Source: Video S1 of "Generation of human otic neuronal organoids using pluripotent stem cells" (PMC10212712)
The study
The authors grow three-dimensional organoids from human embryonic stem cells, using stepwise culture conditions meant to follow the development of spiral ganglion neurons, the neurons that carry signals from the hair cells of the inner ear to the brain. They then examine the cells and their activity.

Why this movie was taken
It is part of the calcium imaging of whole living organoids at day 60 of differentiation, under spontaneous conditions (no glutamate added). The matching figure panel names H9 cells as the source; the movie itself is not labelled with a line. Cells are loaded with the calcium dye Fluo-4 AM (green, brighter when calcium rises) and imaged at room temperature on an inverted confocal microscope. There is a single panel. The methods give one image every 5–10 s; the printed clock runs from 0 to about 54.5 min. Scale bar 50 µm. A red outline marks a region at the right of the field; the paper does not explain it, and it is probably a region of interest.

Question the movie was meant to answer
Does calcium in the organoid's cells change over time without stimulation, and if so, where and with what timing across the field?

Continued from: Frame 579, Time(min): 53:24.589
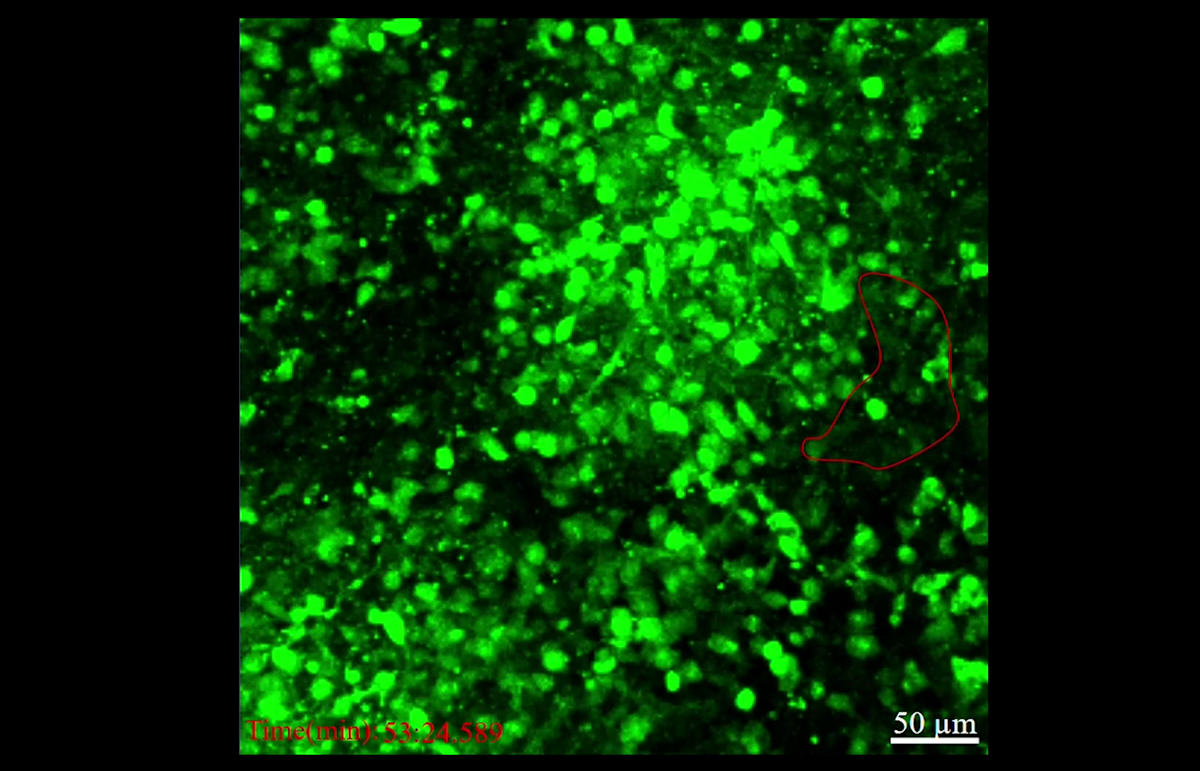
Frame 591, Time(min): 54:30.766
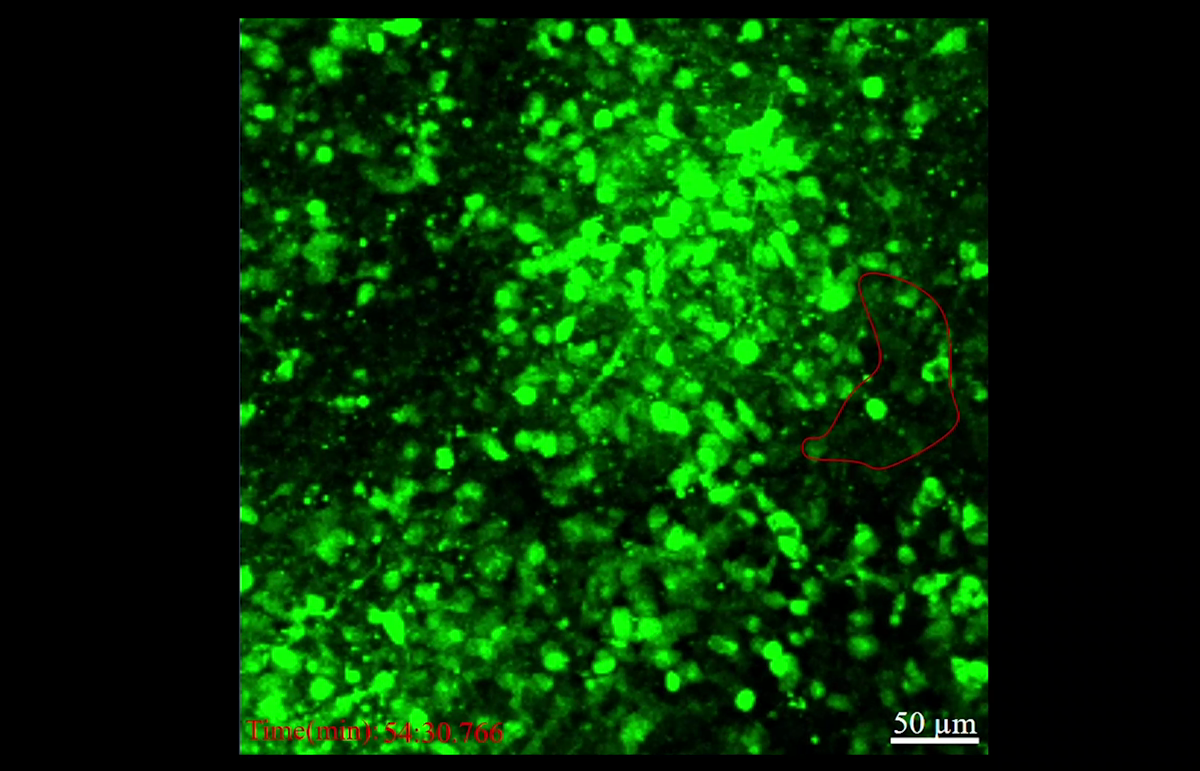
The organoid ends the recording with individual cells still changing calcium on their own. At the far side of the sparse tissue, away from the cluster, one faint cell rises by nearly half within a few images from 53:41 and stays up to the end, while the similar cell beside it does not. Two more cells, one in that same sparse tissue and one closer to the cluster, brighten in the last 15–20 seconds. Their separate starts and steady neighbours favour calcium over a shared focal shift, but none has recovered by 54:30, so I hold this less firmly than the completed transients.

The outlined region has no second wave, and its brightest soma stays steady, though saturation could hide a rise there. The curved cell in the upper cluster keeps its brightness. A cell at the region's right edge shows a bright rim around a darker middle, perhaps a dye-poor nucleus, a vacuole or a ring of neighbours.

Unstimulated, then, these cells signal mostly alone, irregularly and without a shared rhythm, apart from the one wave at 17:38. Blocking spikes, purinergic receptors or gap junctions would test what drives each kind of event.

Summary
This day-60 organoid probably mixes spiral-ganglion-like neurons with glia or progenitors, which Fluo-4 cannot tell apart. Living cells trap the dye, and it brightens when calcium enters through channels or leaves the ER; pumps and exchangers then restore baseline. Without stimulation, scattered single cells raise and clear calcium throughout the 54 minutes, mostly within tens of seconds to a few minutes and without recruiting neighbours. Once, at 17:38–17:46, a calcium wave passes through the outlined region: more than a dozen cells brighten across about 95 by 130 µm, and nearly all are back at baseline by 18:28.

The tissue also changes slowly. The general signal fades by nearly a fifth by 46:32, somata shift by up to about 5 µm, and processes appear and fade without growing tips. These gradual changes fit settling through focus with bleaching or dye loss. One soma at the lower edge of the cluster widens from about 12 to 14 µm before 39:31 and stays wide, for reasons the movie cannot decide.

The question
Yes. Calcium changes over time without stimulation, in two patterns. Single cells fire at separate, irregular times in the lower tissue, in and around the central cluster and in the sparse tissue; examples start at 00:41, 04:31, 22:18, 29:44, 36:41, 45:59 and 50:15. Their rises are usually much faster than their decays, and neighbours stay level, which slow focal drift would not produce. The outlined region instead shows one coordinated event: baseline at 17:30, many cells active at 17:38, more at the margins by 17:46, and recovery by 18:28. It does not recur. There is no rhythm shared across the field. Images about 8 s apart cannot show single spikes or the wave's origin, and saturated somata could hide further rises.

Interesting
1. The wave crosses many cells in seconds and its territory largely matches the red outline. It could be an ATP, IP3 and gap-junction wave in glia or progenitors, as in cochlear supporting cells (PMC13237392), or a shared burst in connected neurons. I am confident of the event and unsure of the mechanism. Faster imaging with cell-type markers, then purinergic, gap-junction or sodium-channel blockers, would separate these.

2. One cell beside a large soma in the lower tissue gives about eleven sharp transients between 04:31 and 50:23, at intervals from about half a minute to ten minutes, with no consistent partner. This suggests intrinsic spiking or repeated store release. I am confident of the events, not of the source. Patch recording, or removing external calcium, would test it.

3. One soma widens over about two minutes before 39:31 and stays wide. This could be sustained calcium entry, swelling under stress, or a wider part entering focus. I am confident of the change but not its cause, and favour focus. Z-stacks with a calcium-insensitive dye, then calcium removal, would separate these.

